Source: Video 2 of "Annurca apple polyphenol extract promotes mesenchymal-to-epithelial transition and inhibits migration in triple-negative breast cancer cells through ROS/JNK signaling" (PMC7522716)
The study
The authors take human triple-negative breast cancer cell lines (MDA-MB-231 and MDA-MB-468), scratch a straight wound in a confluent layer with a pipette tip, film the cells live, and test what a polyphenol extract from Annurca apples (APE) does to their migration, shape and molecular markers.

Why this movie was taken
It belongs to a dose series in MDA-MB-231 cells (untreated, 100, 200 and 300 µM catechin equivalents of APE). This one is the lowest dose, 100 µM, added after the scratch and washing. Single panel, phase contrast, 5x objective, no fluorescent marker: grey levels show cells and the cell-free area only. The cells were kept at 37 °C and 5% CO2. Frames are 20 min apart; the printed clock runs from 00:00 to 28:00 h:m. Scale bar 200 µm. The untreated control is a separate movie and is not shown here.

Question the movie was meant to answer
How do the cells at the wound edges and the cell-free area behave over time in the presence of 100 µM APE?

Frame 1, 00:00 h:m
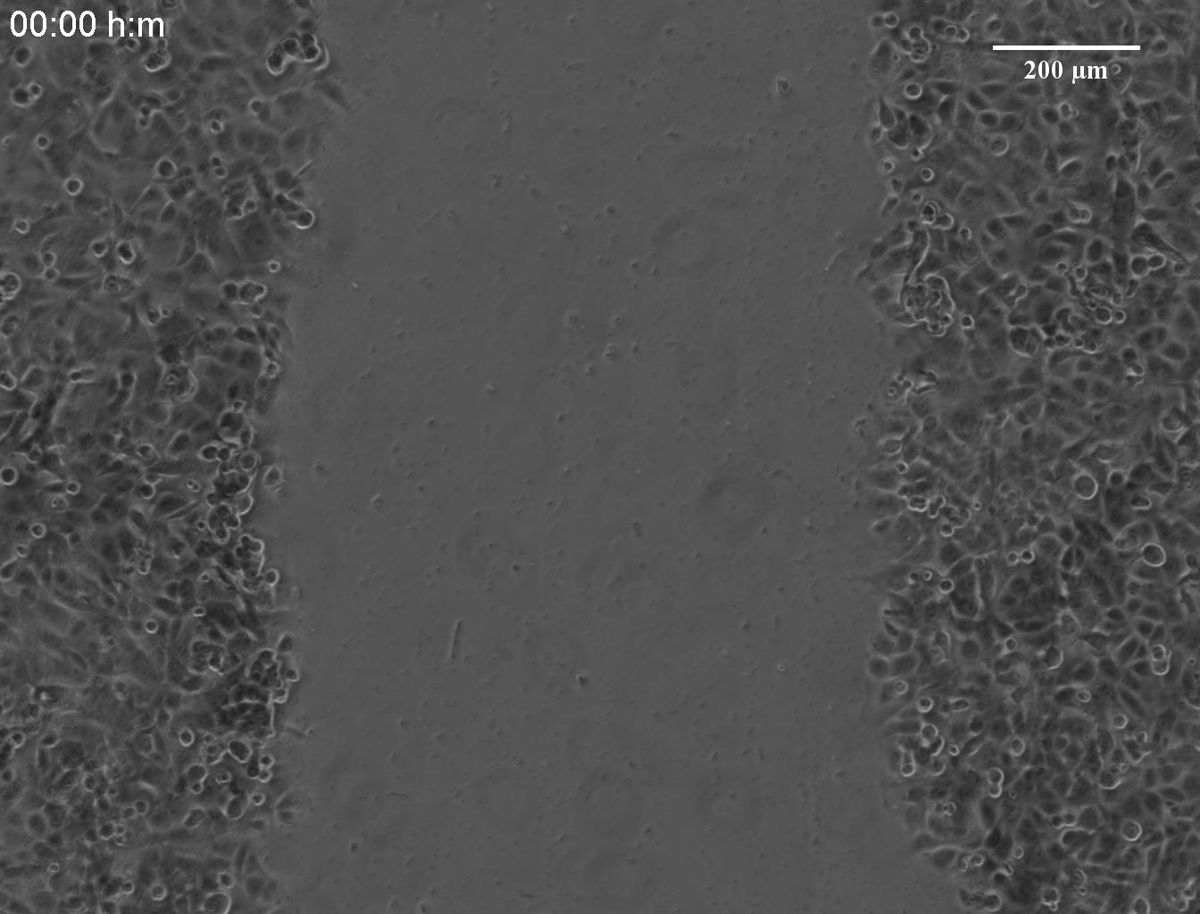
A confluent sheet of MDA-MB-231 cells has just lost a strip of its members to the pipette tip, and the survivors on either side now face bare substrate. These triple-negative cells are mesenchymal: in other work they carry little E-cadherin, so they tend to invade a gap as loosely connected individuals. A cell at a free edge normally polarises through Rac-driven actin assembly, pushes out a lamellipodium, grips the substrate through integrins and pulls its rear forward by myosin contraction; division behind the front can add cells. The experiment asks how far this programme proceeds with 100 µM APE, which may affect motility, adhesion or survival, although without the untreated control this movie alone cannot assign an effect to the extract.

At time zero the wound is about 0.8 mm wide and holds essentially no attached cells, only scattered debris. Behind the margins the cells are packed and mostly polygonal to spindle-shaped. At the edge, many are rounded, phase-bright and heaped into clumps, probably peeled back and partly detached by the scratch. Few show a clear protrusion into the gap, so migration has not visibly begun. Other round cells within the sheet could be mitotic, loosely attached or dying; one frame cannot distinguish these.

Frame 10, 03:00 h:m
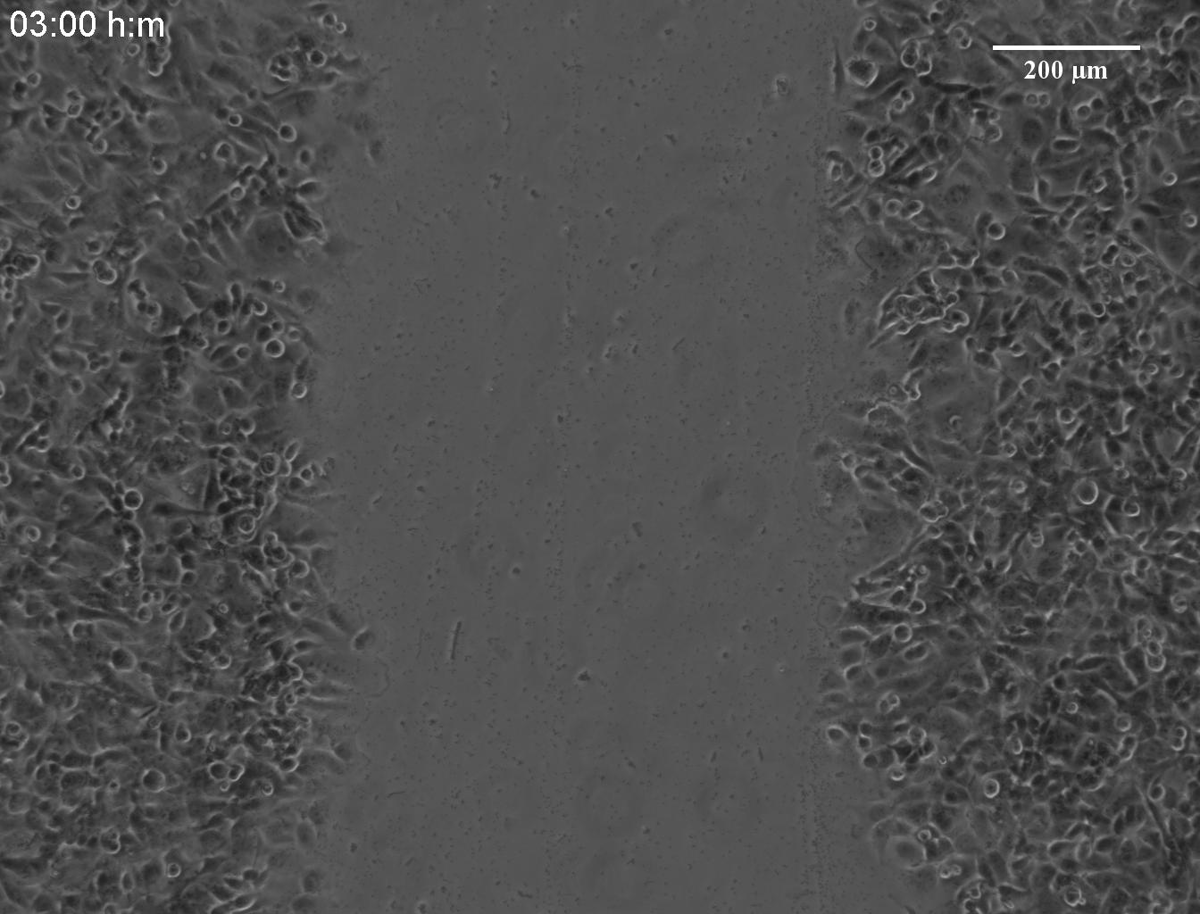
The cells on both sides of the wound have polarised and begun to migrate. The gap has narrowed from about 0.8 to roughly 0.7 mm, so each front has advanced around 50 µm in 3 h, too fast for division to explain. Focus was lost between about 1 and 2 h, so the exact onset is uncertain, but the margins had barely moved by 00:40.

Many edge cells have changed from polygons to spindles and broad, thin cells pointing into the gap, as expected if Rac-driven lamellipodia are pulling against new integrin adhesions. On one side spindle cells project in wedges with flattened cells between them; on the other, a few cells lead their neighbours. This uneven front fits weakly coupled mesenchymal cells. Some of the heaped clumps have loosened, with thin, spread cells reaching out from beneath them, so part of that heaped material was probably viable and could re-spread. Other clumps are still rounded and piled up on the margin.

Cells further back have also elongated, probably as space opens ahead. At 100 µM, APE has not blocked this early response; whether it slows it needs the control.

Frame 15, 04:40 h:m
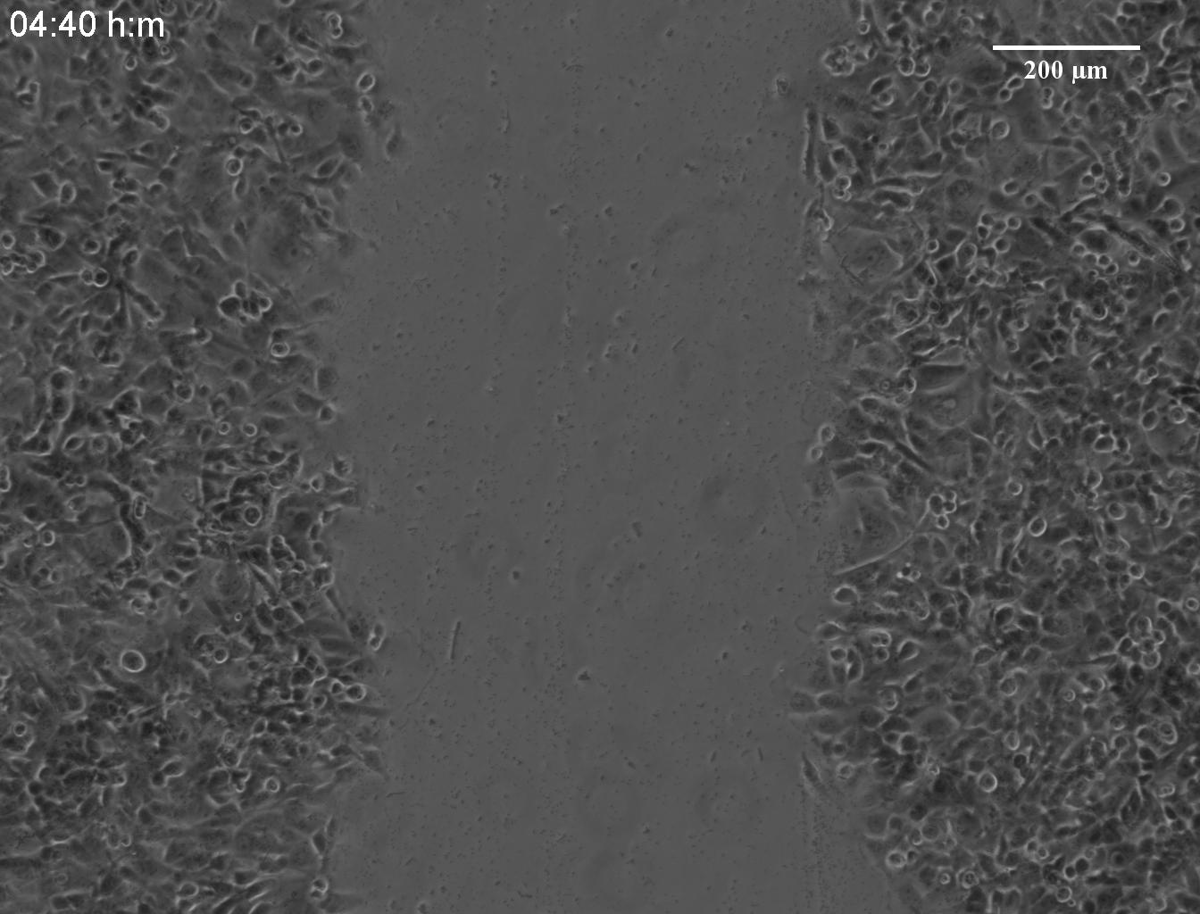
Both fronts keep crawling inward at about their earlier pace: the gap has narrowed from roughly 0.7 to a little over 0.6 mm, or some 15 to 20 µm per hour per side. At 100 µM APE the cells show no sign yet of stalling.

The front remains a mixture of shapes. On one margin a very large, flat cell has spread between groups of spindle cells, with a long, thin cell stretched along its flank. The flat cell probably has a broad lamella with extensive adhesions, while the thin one may be slow to release its rear. Other spindle cells slightly outrun their neighbours, yet none has crossed the open middle alone, so the fronts still move as ragged but continuous margins.

At one tip, a single cell rounded and became a bright doublet over about 40 min. This suits division at the edge, though two rounded neighbours could look the same. Scattered bright, round cells persist, without obvious widespread detachment.

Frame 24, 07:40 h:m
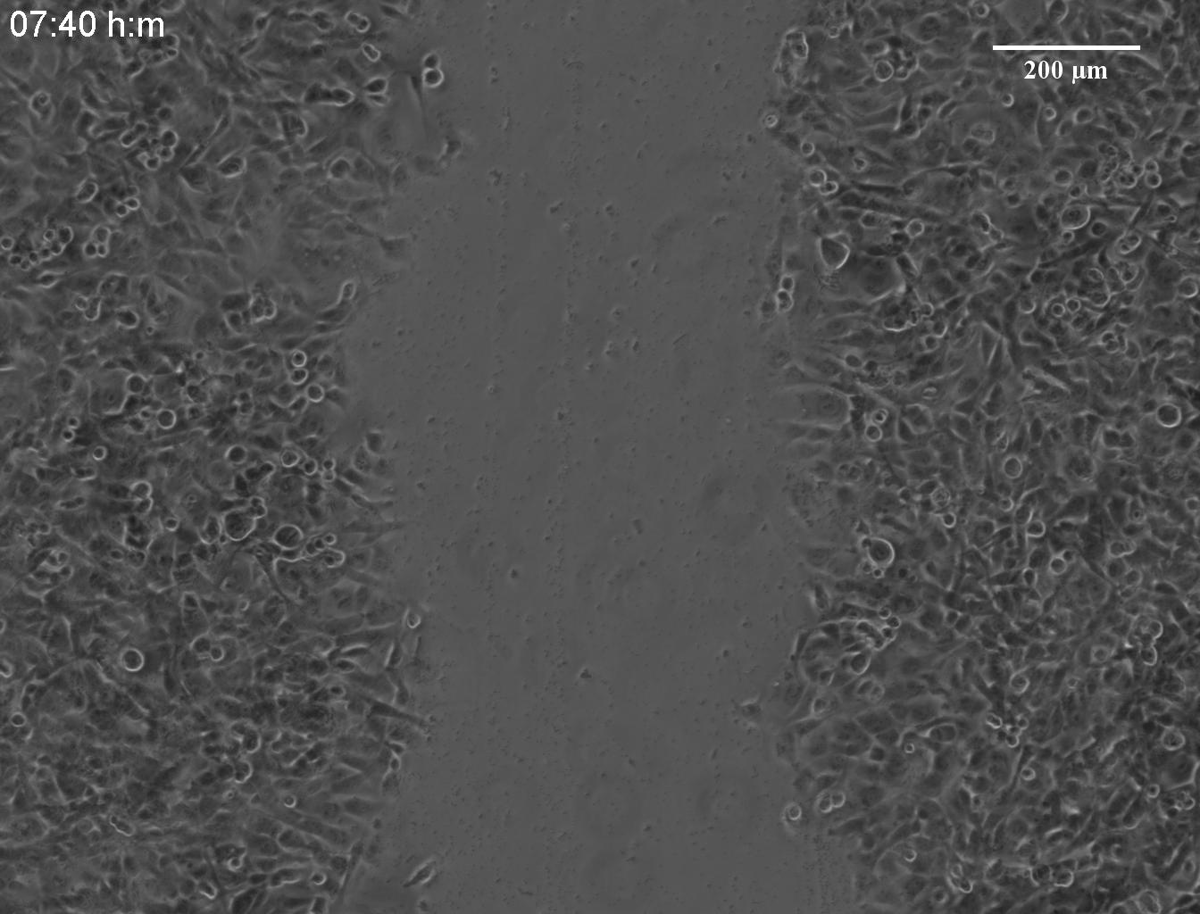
The fronts are still advancing by crawling, with the gap narrowing from a little over 0.6 to about 0.53 mm. That is again roughly 15 to 20 µm per hour per side, so 100 µM APE has not produced a progressive slowdown. Advance is uneven: one margin has pushed out a broad lobe by about 60 µm while a stretch just below it has moved only about 25 µm, and a spindle cell has slipped slightly ahead of its neighbours, as expected of weak cell-cell coupling.

The very large flat edge cell retracted. Between about 05:20 and 05:40 its lamella collapsed, leaving a concave notch, and by 06:40 it was a large, bright, rounded body. Its adhesions were therefore releasable; entry into mitosis, contraction or injury could explain this, and no division is visible yet. Thin, spread cells have since refilled the notch, so losing one leader does not halt the front.

On the opposite lobe, two rounded bodies appeared side by side between 07:00 and 07:20, with flat or spindle-shaped cells there before and no single round cell. Two neighbours contracting together therefore fit at least as well as division.

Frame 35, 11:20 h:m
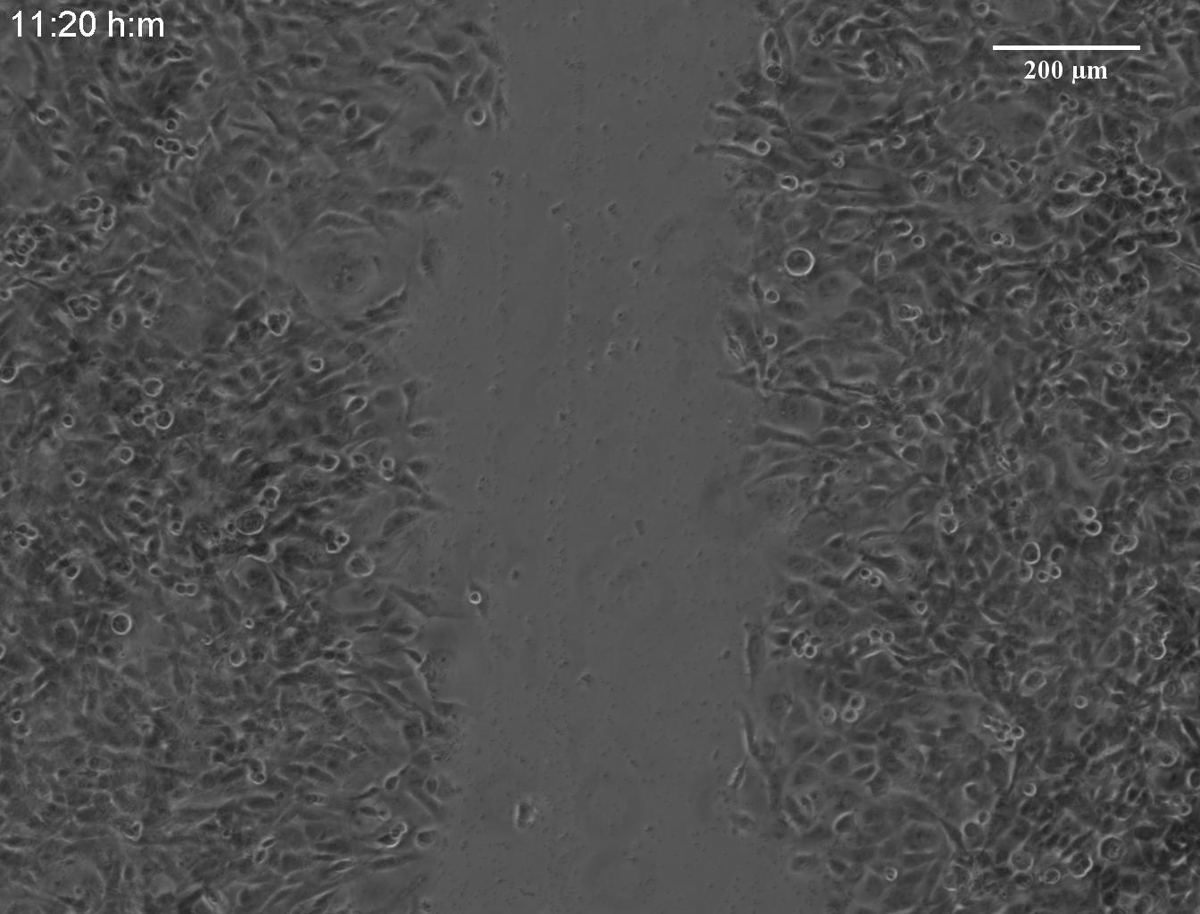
The fronts are still closing the wound by crawling, narrowing it from about 0.53 to roughly 0.41 mm. At about 16 µm per hour per side, this is the earlier pace, so 100 µM APE has caused no visible stall by 11 h. The margin's lagging concave stretch has partly caught up with the lobe above it, probably because its cells still had free substrate to grip.

One spindle cell has now left its margin, moving about 150 µm and ending alone in the gap, around 100 µm ahead of its neighbours. Most of its progress came before 10:00. Migration fits weak cell-cell coupling, though passive drift could contribute.

The former giant leader, round since about 06:40, broke up at about 09:20 into a row of smaller bodies. The largest of these was spread again by 11:00, while tiny round bodies stayed beside it. An abnormal, perhaps multipolar, division fits, as does contraction with heavy blebbing. In other work about 35% of MDA-MB-231 cells carry extra centrosomes, which favour multipolar spindles [PMC12121739]. Deeper in the same sheet, a large rounded cell seen at 09:00 became several bright bodies by 09:40, again compatible with division. Another stayed round throughout, longer than a usual mitosis, so arrest or poor attachment is likelier. A very large flat cell, perhaps polyploid, remains spread behind the opposite front.

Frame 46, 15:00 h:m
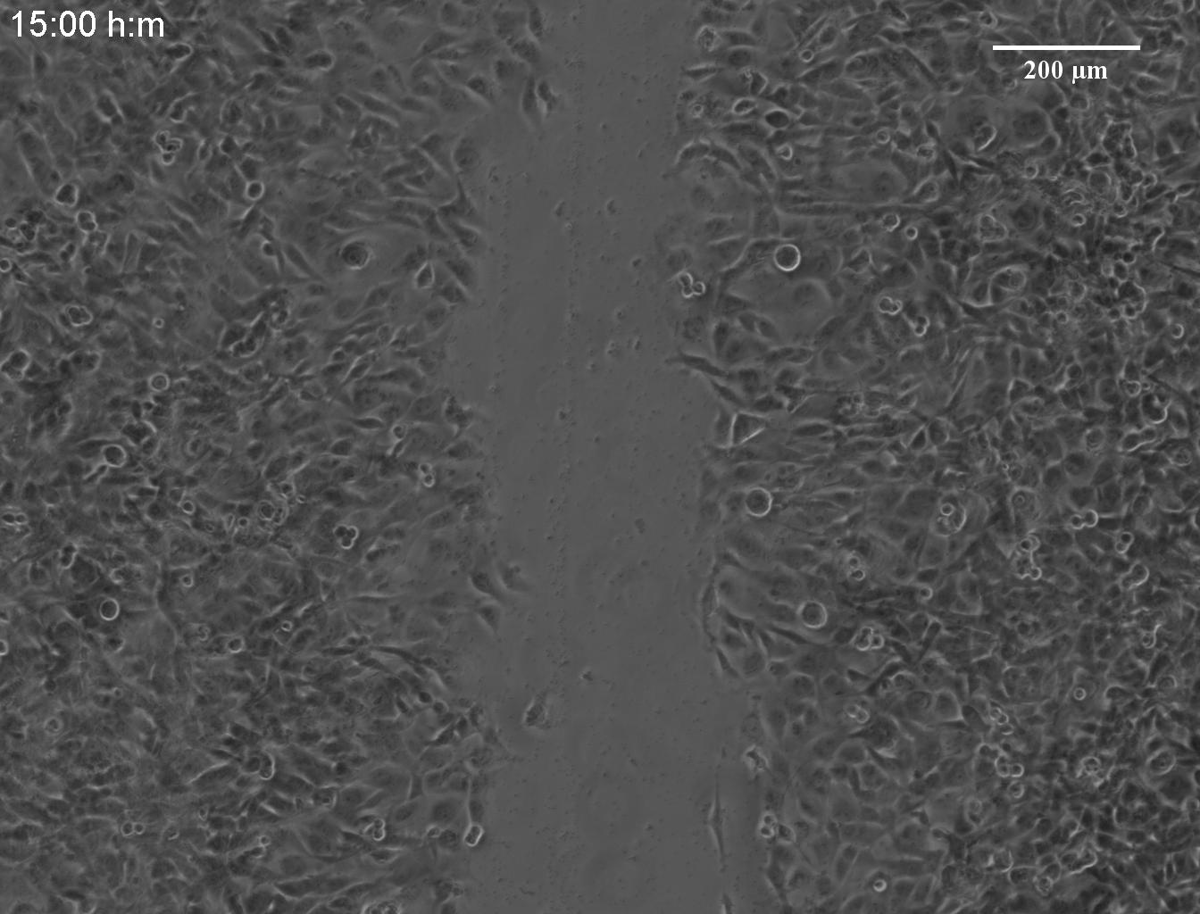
The two fronts are still closing the wound by steady crawling: the gap shrinks from about 0.41 to 0.30 mm, again about 15 µm per hour per side. At 100 µM APE the cells show no stall by 15 h. Edge cells remain spindles and thin, spread cells, and both margins have advanced.

The lone cell has travelled roughly 140 µm along the gap rather than across it, changing between elongated and compact shapes while the debris on the substrate stayed put. This favours active migration over passive drift, with direction poorly guided once contact with neighbours is lost. Near the opposite margin, a separated spindle has settled parallel to the edge.

The very large flat cell has drawn the granular material around its nucleus into a compact, dense mass, beginning near 12:20 and marked by 13:40, while its broad lamella stays spread. It has not rounded up, so it is probably reorganising its interior rather than entering mitosis. Across the wound, two large cells behind the front have rounded up, one from about 13:20 and the other between 14:00 and 14:40, and neither has visibly divided. Mitotic entry is likely, but detachment or stress is possible. An older rounded neighbour has stayed round throughout, so arrest or poor adhesion remains likelier there.

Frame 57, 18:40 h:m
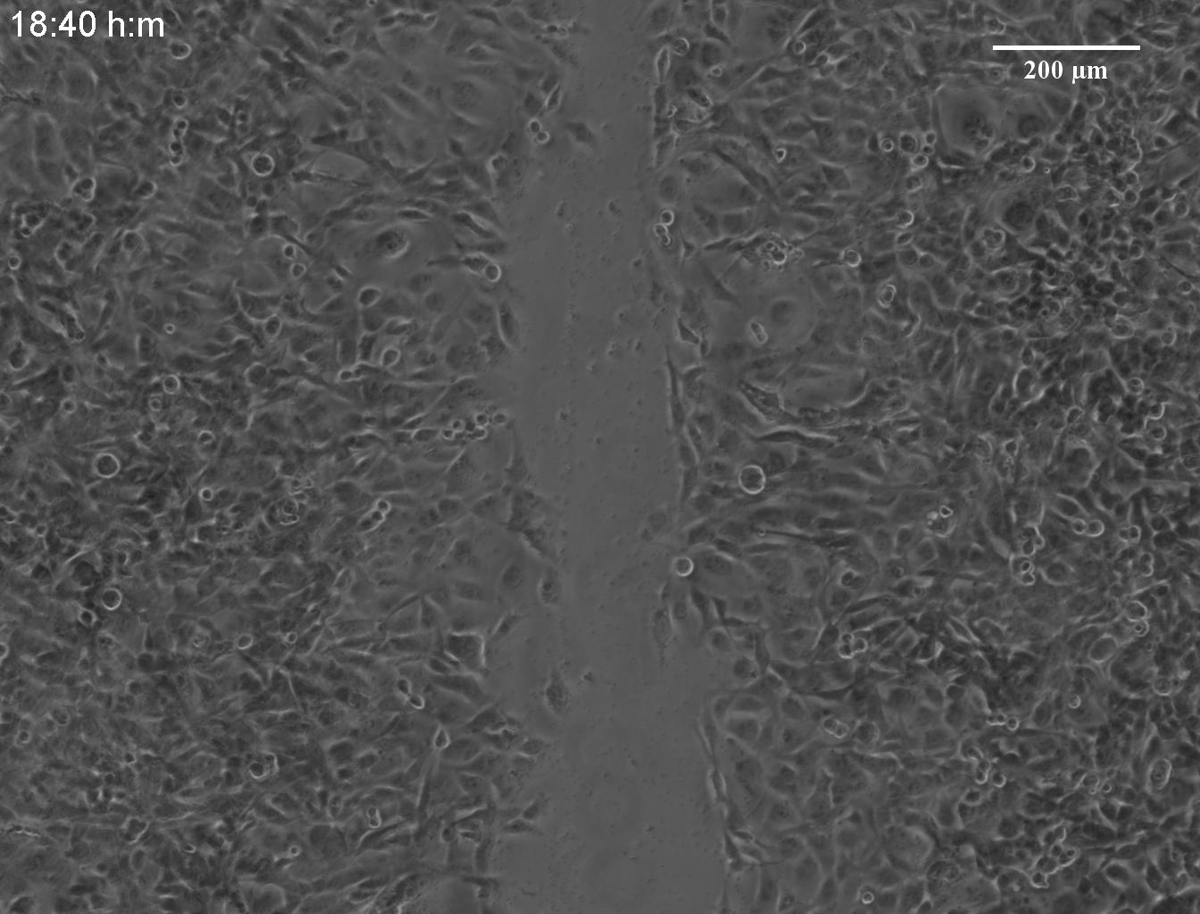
The fronts keep closing the wound, but perhaps slightly more slowly: the gap narrows from about 0.30 to 0.20 mm, or roughly 12 to 14 µm per hour per side. The ragged margins make this drop too small to count as a stall.

Many spindles on one margin now lie along the edge rather than pointing inward. This may reflect tension or guidance along the border, yet that margin still advances. The previously separated spindle has been absorbed into this line. The lone cell has moved only about 35 µm, and the margin it came from is catching up with it.

Rounded cells have different fates. One near the edge rounded by 15:40, split into two linked bodies by 16:40, and both then spread as slender cells, so it divided after about an hour. Another lost its sphere by 15:20, becoming a lobed cluster that had mostly flattened by 16:00; irregular division or blebbing would fit. A third, round for about 10 h, became a cluster of small bright bodies by 18:40, suggesting apoptosis or failed division. A fourth, round since about 13:40, is still round, consistent with arrest or poor adhesion. Without the control, none can be attributed to APE.

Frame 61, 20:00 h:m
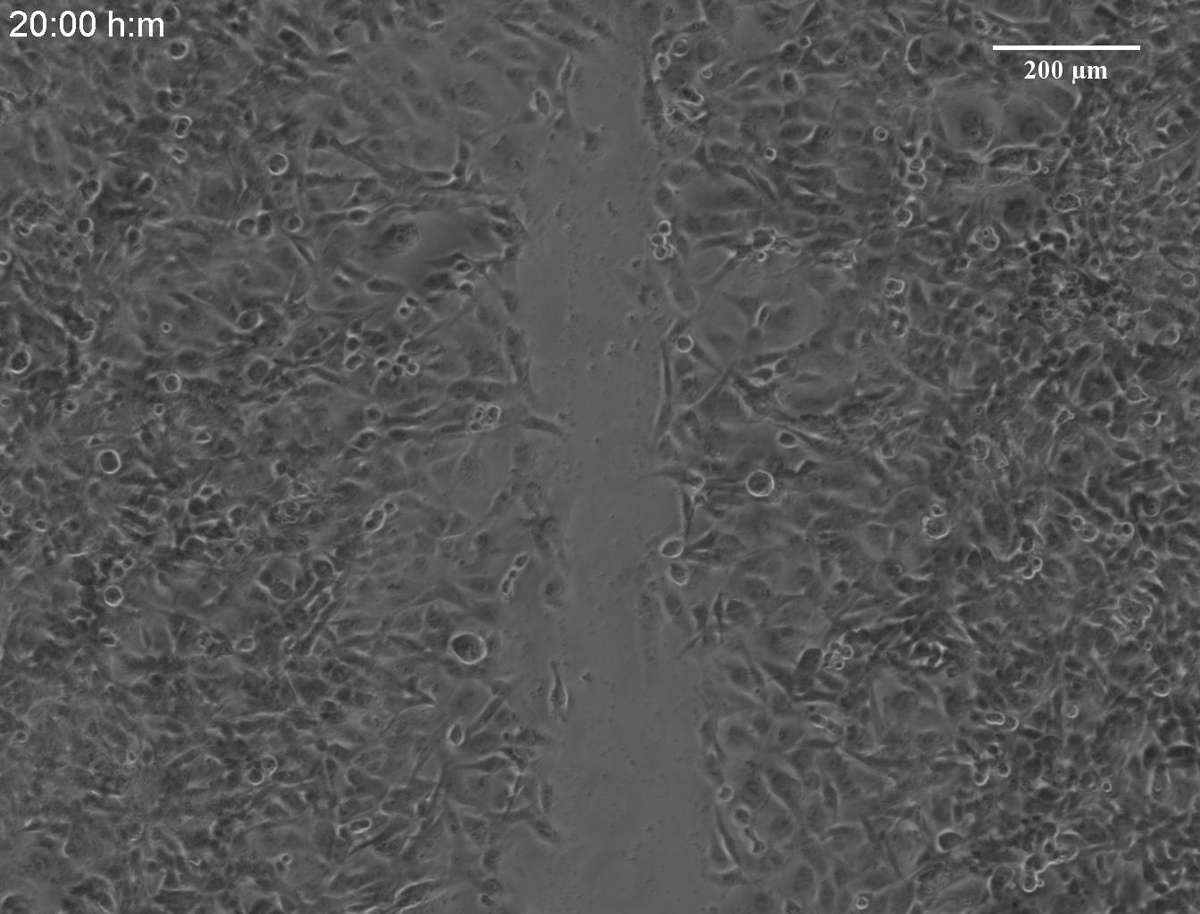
The fronts keep closing by individual crawling: the gap goes from about 0.20 to 0.17 mm, or 10 to 13 µm per hour per side. That resembles the previous interval, so the mild slowing may be real, but the margins are too ragged to call it a stall at 100 µM APE.

Both edges still produce leaders. A spindle cell on one margin has pushed across the gap well ahead of its neighbours, and on the opposite margin a cell has extended a thin process inward. The cells lying along the border therefore have not lost the ability to protrude.

Behind the front, a large, flat, angular cell released most of its adhesions and rounded up between 18:40 and 19:20, and it is still round. Mitotic entry is likely, and its size suggests polyploidy. The large round cell across the wound remains round. Within the sheet, clusters of small bright bodies, several of them already there at 18:40, persist among attached cells; blebbing, death or loosely attached remnants could all look like this.

